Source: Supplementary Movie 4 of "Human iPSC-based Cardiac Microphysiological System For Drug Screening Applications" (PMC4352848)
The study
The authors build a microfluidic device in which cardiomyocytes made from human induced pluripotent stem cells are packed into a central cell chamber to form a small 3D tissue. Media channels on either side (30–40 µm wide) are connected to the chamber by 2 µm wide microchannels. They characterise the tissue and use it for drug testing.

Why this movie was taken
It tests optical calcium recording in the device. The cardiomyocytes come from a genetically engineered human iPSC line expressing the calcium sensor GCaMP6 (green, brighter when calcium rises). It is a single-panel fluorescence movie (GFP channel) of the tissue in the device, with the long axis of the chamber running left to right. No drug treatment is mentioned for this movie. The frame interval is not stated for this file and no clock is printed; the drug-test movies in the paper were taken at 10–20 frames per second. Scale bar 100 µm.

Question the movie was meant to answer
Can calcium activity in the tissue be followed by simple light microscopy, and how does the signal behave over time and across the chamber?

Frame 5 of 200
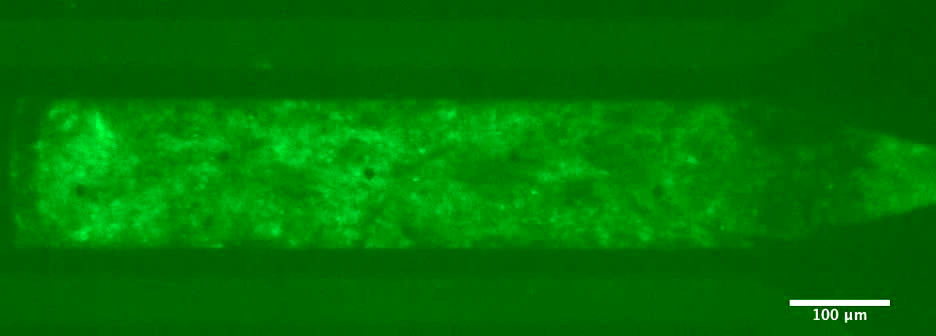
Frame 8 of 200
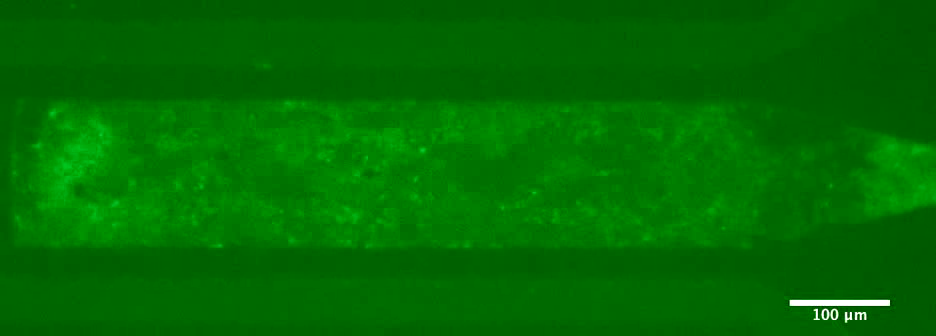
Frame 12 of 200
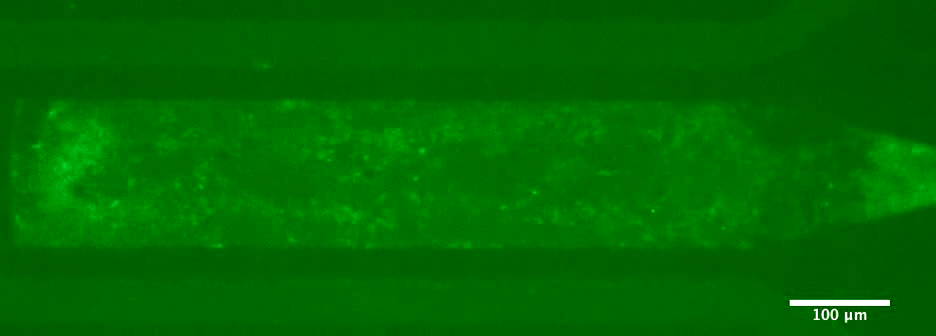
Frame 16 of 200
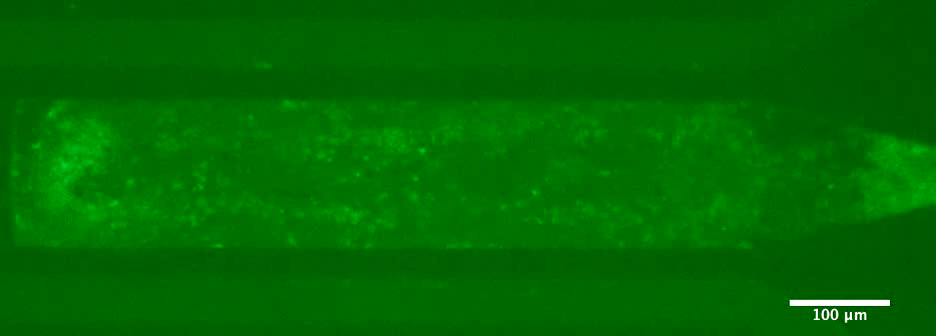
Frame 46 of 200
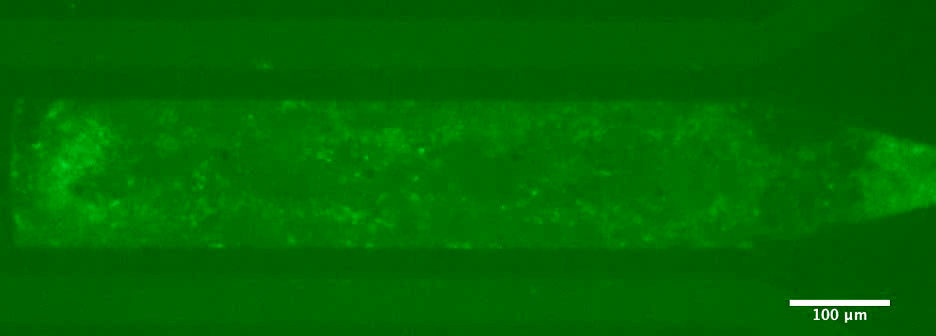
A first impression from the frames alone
The neck-side half starts late but recovers early: calcium transient duration differs along one coupled tissue. The notes' measurements show the neck-side end lagging the middle at each upstroke. Yet after scaling each half to its own peak, the neck-side half recovers about 0.3 frame before the closed-end half (72% against 82% left at frame 6; 51% against 61% at frame 37; 39% against 46% at frame 83). Because the two shifts have opposite signs, a conduction delay, rolling shutter or uniform lag cannot make both, so the transient is probably shorter there. It is established that late-activated myocardium can repolarise earlier, and that coupling shortens the action potential where a wave ends at a boundary. A purely symmetric boundary effect should shorten both ends, however, and the closed-end half stays up longer. A local difference is therefore more likely: shorter action potential, faster SERCA or exchanger removal, a different cell subtype mix, or a lower load. If real, one beating chamber holds a repolarisation gradient that an averaged drug read-out would hide.

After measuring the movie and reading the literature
Calcium signal ends earlier in one tissue half
In one small beating strip of lab-grown human heart cells, both halves switch on together, but calcium in the half nearest the loading neck falls about 0.3 frame (roughly 20 ms) sooner on 13 of 13 beats, which is probably the ordinary patchiness already known in stem-cell-derived heart tissue.

What cannot be tested comes first. There is one calcium movie of one tissue, at a rate I infer as about 15 frames per second, with no voltage recording, subtype stain or contraction blocker. The cause is therefore open.

What is seen is firm. The tissue lights up almost at once but does not dim evenly. The half toward the loading neck passes half-recovery 0.28 frame before the closed-end half in 13 of 13 beats. Null splits differ by 0.03-0.04 frame and an injected 0.3-frame delay is recovered. Odd and even beats give nearly the same duration profile (r = 0.996).

The first reader's other claim fails. The neck half does not start late: the half-to-half difference is 0.00 frame, with the neck later in 7 of 12 beats. Each outer end lags the middle by 0.12 frame, in 12 of 12 beats. Yet relative to the middle only the neck end is shorter (-0.35 frame); the closed end is slightly longer (+0.07), each in 12 of 12 beats. So late activation or an edge effect alone does not explain the map. Nor is it a simple gradient: the outermost neck strip is not early.

Simple artefacts fit poorly. Opposite gamma corrections, removing bright pixels and matching amplitude keep the difference. A compressive read-out should lift the closed half on rise and fall alike, but the sign reverses through the upper rise. Tissue shift is under one pixel. My sharpness index could not settle focus movement.

On the six whole-stored frames in the decline, an earlier start fits better than a faster rate. That leans toward a shorter plateau rather than faster pumping. Against it, the halves reconverge in the compressed tail when all frames are used.

It is not a rule of the neck. Neck motion relaxes earlier here (12 of 12 beats) and in movie 3 (6 of 7), but later in movies 5 (22 of 22) and 6 (48 of 48), which share a device. Motion is an indirect proxy.

The paper plots one averaged fluorescence trace and calls beating homogeneous. Its supplement shows atrial and ventricular light-chain transcripts together in bulk, without location. The nearest opened paper maps long and short action-potential regions inside single stem-cell cardiac clusters (PMC4700458). What is left is one smaller example seen with a calcium reporter on a chip. Ordinary regional heterogeneity is likeliest, at about 55%.

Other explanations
1. Local difference in calcium removal or buffering (SERCA, NCX, GCaMP load), about 17%. Against: a rate change fits the keyframes worse (6 points) and baseline brightness has little effect. Not excluded.
2. Electrotonic effect of activation order or boundary, about 10%. For: 20 ms lies within the 10-20 ms discussed for this in PMC4700458, and late-activated tissue can be shorter (PMC3792354). Against: both ends activate equally late (12 of 12 beats each) but the closed end is slightly longer than the middle (+0.07, 12 of 12) and the neck end shorter.
3. Mechanical load or stretch feedback, about 8%. Contraction is toward the middle and differs between ends. Untestable here.
4. Optical or display artefact, about 10%. A static compressive response predicts the closed half higher on rise as well as fall; it is lower on rise at 0.6-0.95 (-0.014, -0.023) and higher on fall (+0.100, +0.051), though at 0.15-0.4 the rise sign is positive (+0.023, 3 points). In-plane motion is under 1 pixel. Within the closed half bigger signals are shorter (rho -0.57), not longer. Sharpness runs alike in both halves, but that index also follows brightness, so out-of-focus movement stays open.
5. Conduction delay or rolling shutter as sole cause: excluded, they shift both edges alike.

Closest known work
PMC4700458 (opened), nearest: optical voltage maps of human ES-derived cardiac clusters show distinct regions of long and short APD80 inside single coupled clusters; 14 of 32 clusters held cells of different groups in the 2-group analysis; activation-order and boundary explanations rejected. Same: regional duration differences in one coupled stem-cell cardiac tissue, not tied to activation. Differs: voltage, paced, about 100 ms spread; here GCaMP, spontaneous, about 20-40 ms, on a chip. LEFT AS NEW: only that one example exists in a calcium reporter chip tissue (n = 1). PMC3792354 (opened): late activation = shorter APD in rat, weaker in pig; fits one end only. PMC10932571 (opened): searched words gave only reference-list hits. PMC4410286 (same group's video and calcium method): could not be opened, unchecked.

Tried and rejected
Tests run: gamma both ways, clipping mask, amplitude match, baseline regression; compression loop; keyframes, shift v rate; nulls and injected delay; motion; per-beat counts and sharpness. Rejected: neck half starting late; a fixed neck rule in motion; a simple monotonic gradient. Inconclusive: sharpness as a focus test (blurring lowers it as expected, but brightness also moves it); decay tau over all frames (2.18 neck v 1.84 closed, compressed tail); bright-field motion widths, only 1.6-3.3 frames long.

